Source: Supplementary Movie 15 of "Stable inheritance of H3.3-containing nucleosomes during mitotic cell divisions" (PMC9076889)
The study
The authors fuse a SNAP tag to endogenous H3.1 or H3.3, label the tagged histone already present with a fluorescent dye, wash the dye out, and follow the labelled (parental) histone in single living cells through the cell cycle, in wild type and in mutants of histone chaperones and replication-fork proteins.

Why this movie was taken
It is the double mutant in the H3.3 series: Mcm2-2A (Mcm2 mutated so that it is defective in histone binding) plus Pole4 knockout (a DNA polymerase epsilon subunit). Red is TMR dye on H3.3-SNAP; H3.3 made after the wash is not labelled. Single panel, no second marker and no printed clock. Spinning-disk maximum projections of z-series (3 µm steps, 21 µm depth), imaging begun at least 4 h after labelling. Frames were collected every 20 min for 16 h; this file has 40 frames, so it may be an excerpt. Scale bar 10 µm.

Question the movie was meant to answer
How do the amount and distribution of labelled parental H3.3 behave over time in cells carrying both mutations?

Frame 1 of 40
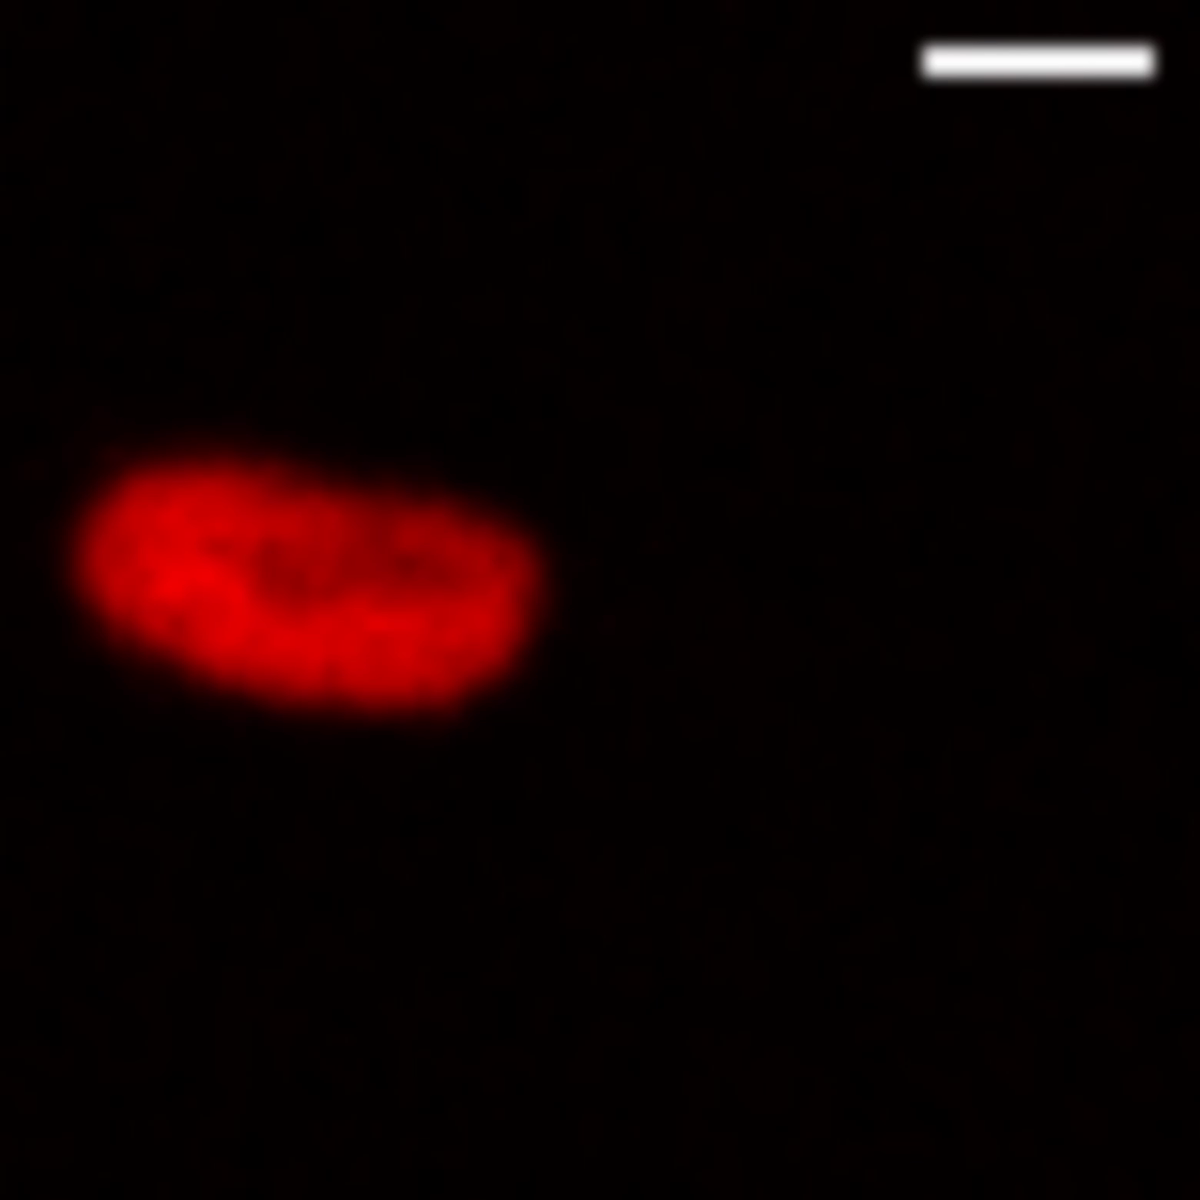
The stem cell is in interphase, its parental H3.3 spread through decondensed chromatin: TMR-labelled histone fills one smooth oval nucleus about 20 µm long and 10 µm wide, with no condensed chromosomes. Dimmer patches inside are probably nucleoli, which hold little chromatin; the projection blurs them with chromatin above and below. The dark surroundings show little labelled histone outside the nucleus, as expected if most of it is built into nucleosomes.

In other work, HIRA and DAXX–ATRX deposit H3.3 throughout the cell cycle, at active genes and at repeats respectively, and transcription and remodelling slowly turn it over. At replication forks, old H3–H4 is stripped ahead of the helicase and passed to the daughter strands: Mcm2 helps carry it to the lagging strand and Pole3–Pole4 to the leading strand. This cell lacks full function in both routes, so parental H3.3 might be lost during S phase, or recaptured by other chaperones.

Because H3.3 made after the wash is dark, the signal can only fall through eviction, degradation, division between daughters, or bleaching. This frame sets the starting level; it cannot distinguish G1, S or G2, nor show any defect yet.

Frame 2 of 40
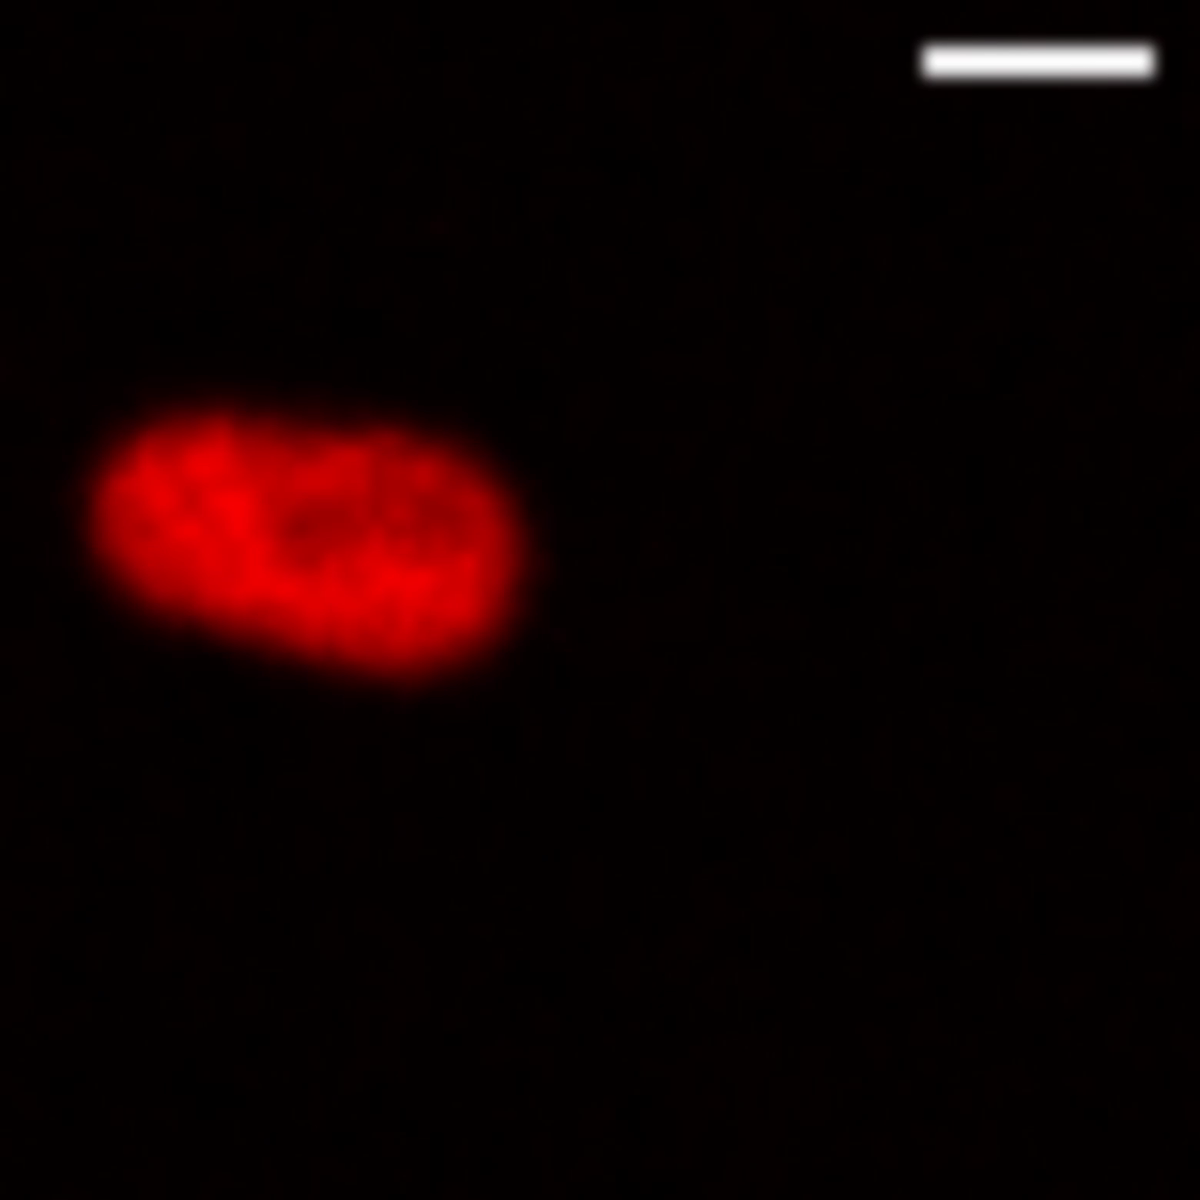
The cell stays in interphase and keeps its parental H3.3 in chromatin: over this interval, about 20 min if the frames are consecutive, the labelled nucleus shows no clear loss of signal and no condensing chromosomes. The same weakly labelled patches persist near the middle and toward one end, which supports reading them as nucleoli rather than as places where H3.3 has just been evicted.

The nucleus shifts by a few micrometres and becomes slightly shorter and plumper, probably because the cell is moving or changing its attachment, with the cytoskeleton pushing on a soft stem cell nucleus. Its chromatin looks marginally brighter in places. No new labelled H3.3 can be made, so this more likely reflects chromatin stacked more thickly along the projection, or focus, than any gain of histone.

One stable interval says little about the mutations, since replication-linked loss would build up over hours and nothing here shows whether forks are active.

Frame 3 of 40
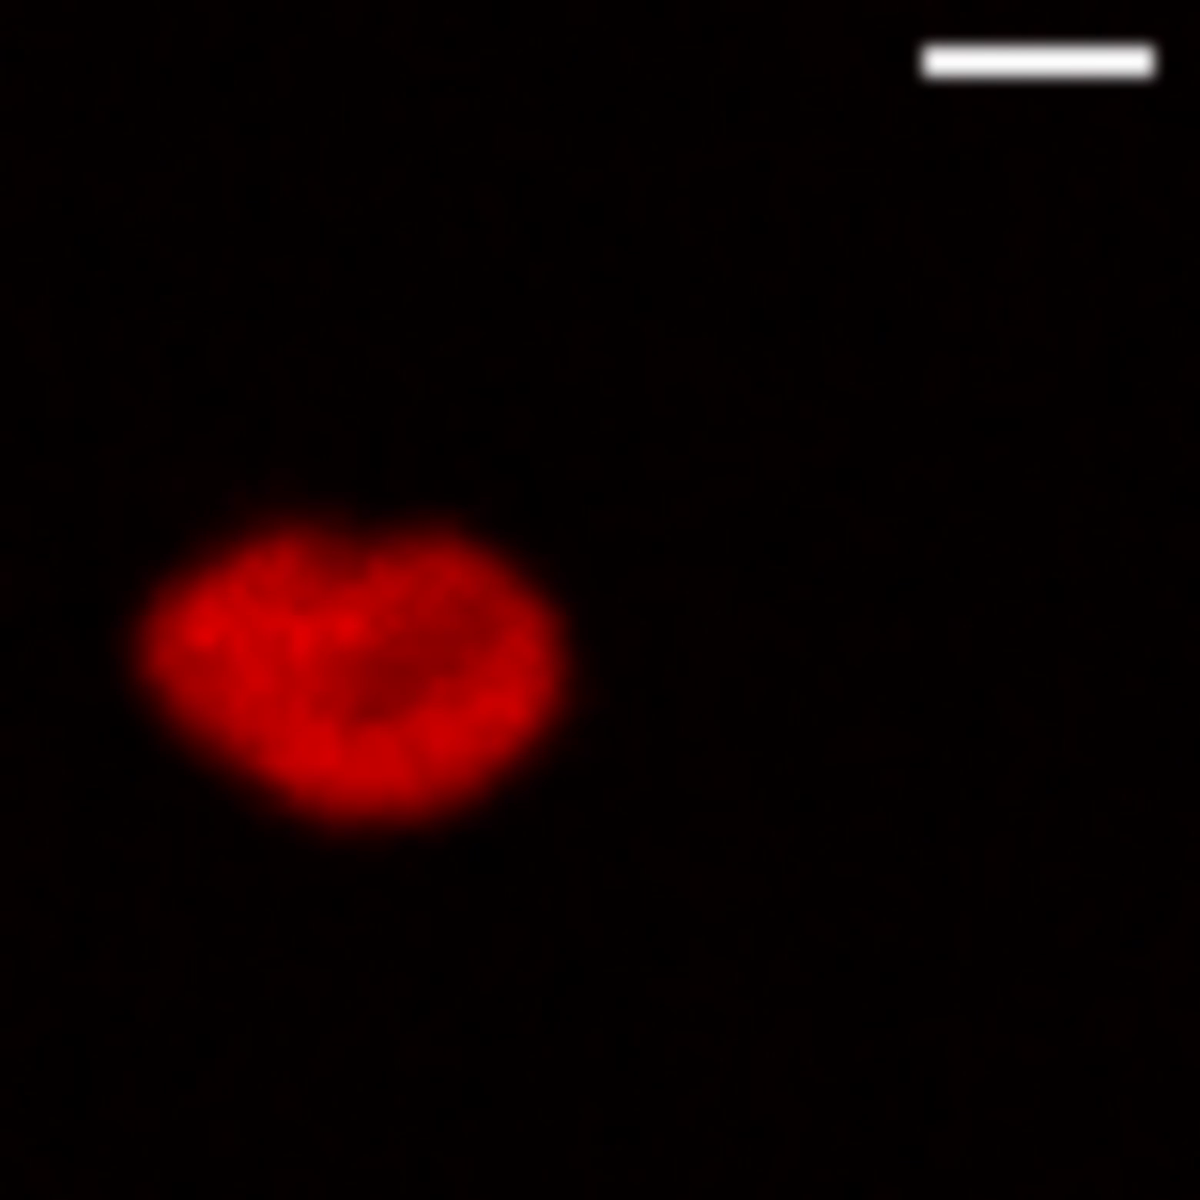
The nucleus is being deformed while the cell remains in interphase: it moves about 6 µm, broadens from roughly 10 to 12 µm across, and gains a shallow cleft on one side. Embryonic stem cell nuclei have little lamin A/C [PMC3581495] and probably bend easily, so microtubules or actin around the centrosome, or an unlabelled neighbour pressing on it, could produce such a dent. It is not division, because the chromatin stays decondensed and continuous beneath the cleft.

The weakly labelled regions now look like one elongated zone, probably nucleoli that have merged or come into line as the nucleus turned.

Parental H3.3 is about 11% dimmer but covers about 12% more projected area, so brightness times area is unchanged. The same labelled chromatin has probably been spread thinner as the nucleus flattened; no eviction at forks, and no bleaching, is needed to explain it. This also fits the slight brightening one interval earlier, when the nucleus covered a little less area.

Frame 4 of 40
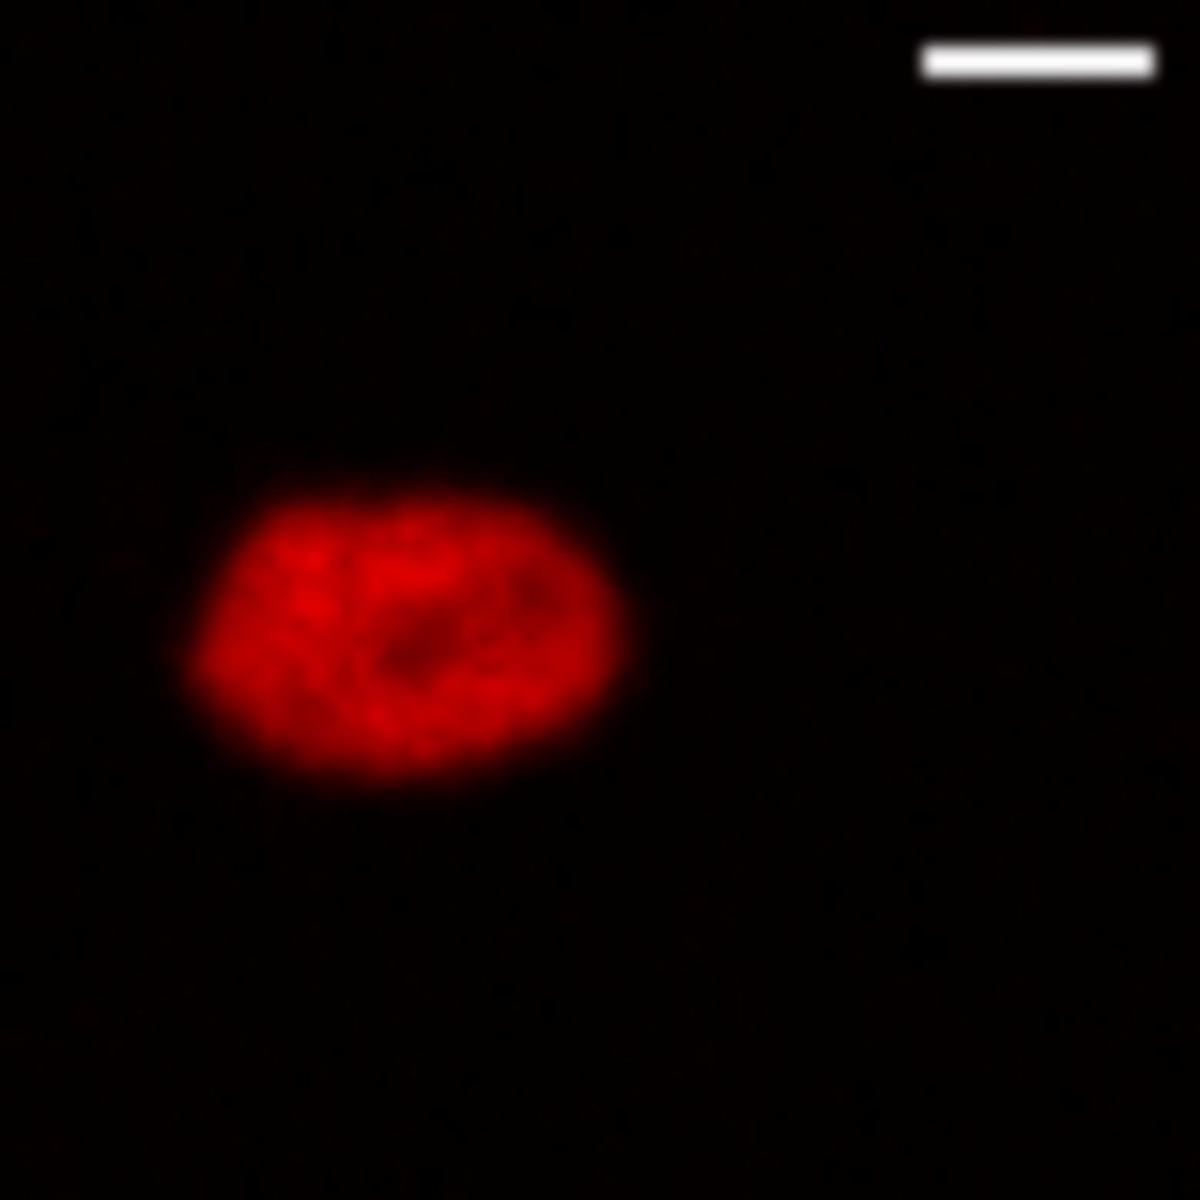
The nucleus loses its dent while the cell stays in interphase. The cleft has flattened to a faint dip within one interval as the nucleus moves about 3 µm, although the nucleus stays about 12 µm wide rather than returning to its earlier, narrower form. Recovery this fast fits a transient push on a soft, lamin A/C-poor nucleus, from the cell's own cytoskeleton or an unlabelled neighbour, rather than a fixed lobe. The force itself is not visible.

The elongated zone of weak label is again two separate patches, one near the centre and one toward one end. The nucleoli therefore probably had not merged in the previous frame; they more likely overlapped or blurred together as the nucleus turned or shifted in focus.

Parental H3.3 keeps the lower brightness it reached when the nucleus broadened, with finer mottling between denser and looser chromatin. It has not rebounded, and neither has the nucleus narrowed, so label density is still following how widely the chromatin is spread. Brightness times area is level, so no net loss is evident yet. The cell's stage within interphase remains unknown.

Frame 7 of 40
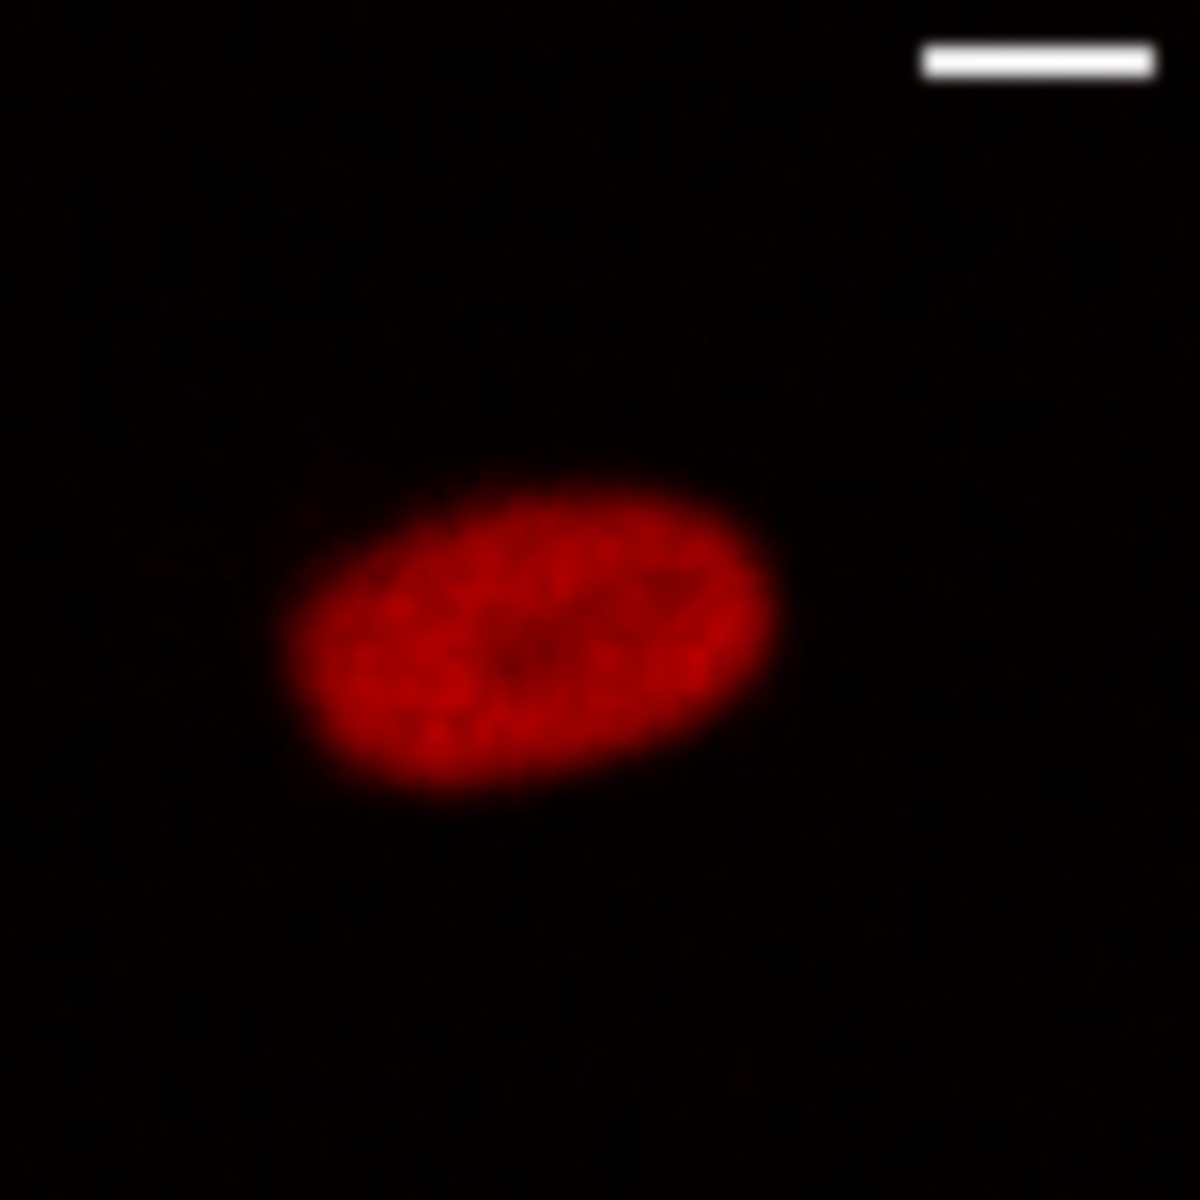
The cell is still in interphase, and its nucleus has rounded out the remaining dip and lengthened to about 21 µm. Most of the displacement, some 3–4 µm with a tilt of the long axis, comes in the last third of this roughly one-hour interval. This is probably the soft nucleus being carried and turned by the cytoskeleton as the cell moves. The weakly labelled central zone merges and separates from frame to frame, which fits nucleoli seen from changing angles.

Parental H3.3 looks dimmer and more even at the end: the brighter patches fade over the last two intervals, and average brightness falls by about 13%. The projected nuclear area grows by about 15% over the same period, so the fall is one of density, with no net loss of label. Flattening would spread the chromatin in this way, and swelling or early growth of the nucleus would thin it too. With no replication marker, neither can be tied to forks. What speaks against eviction or bleaching here is that the area-weighted signal holds steady.

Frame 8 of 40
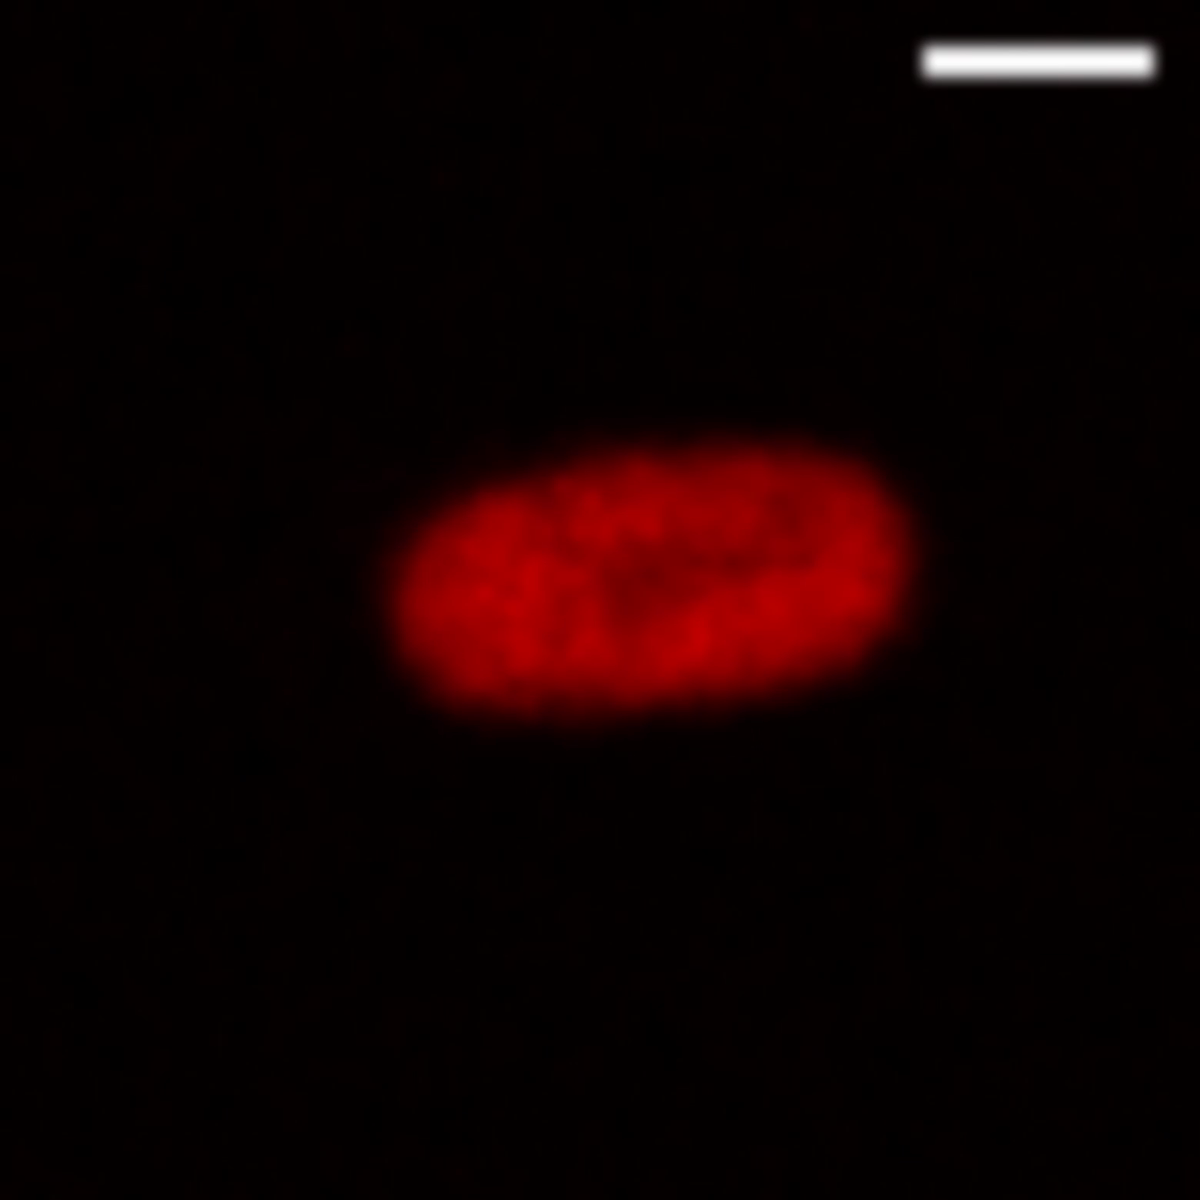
The cell is probably migrating or being pulled along within interphase. In one interval its nucleus travels about 5–6 µm, roughly along its own long axis, and becomes slightly longer and narrower, about 22 by 11 µm. Elongation in the direction of travel fits cytoskeletal pulling or lateral squeezing of a soft nucleus, although a roll about its long axis would also narrow its outline. With no cytoplasmic marker, cell crawling cannot be separated from movement of the nucleus inside the cell, or from a push by an unlabelled neighbour.

The weakly labelled nucleolar zone is drawn out along the same axis, and the mottling between denser and looser chromatin is clearer again. Parental H3.3 is no dimmer than before, and slightly brighter in patches, over a similar projected area. The fading noted last time therefore has not continued, which favours focus or nuclear shape over progressive eviction. Chromatin remains decondensed, with no sign of mitotic entry.

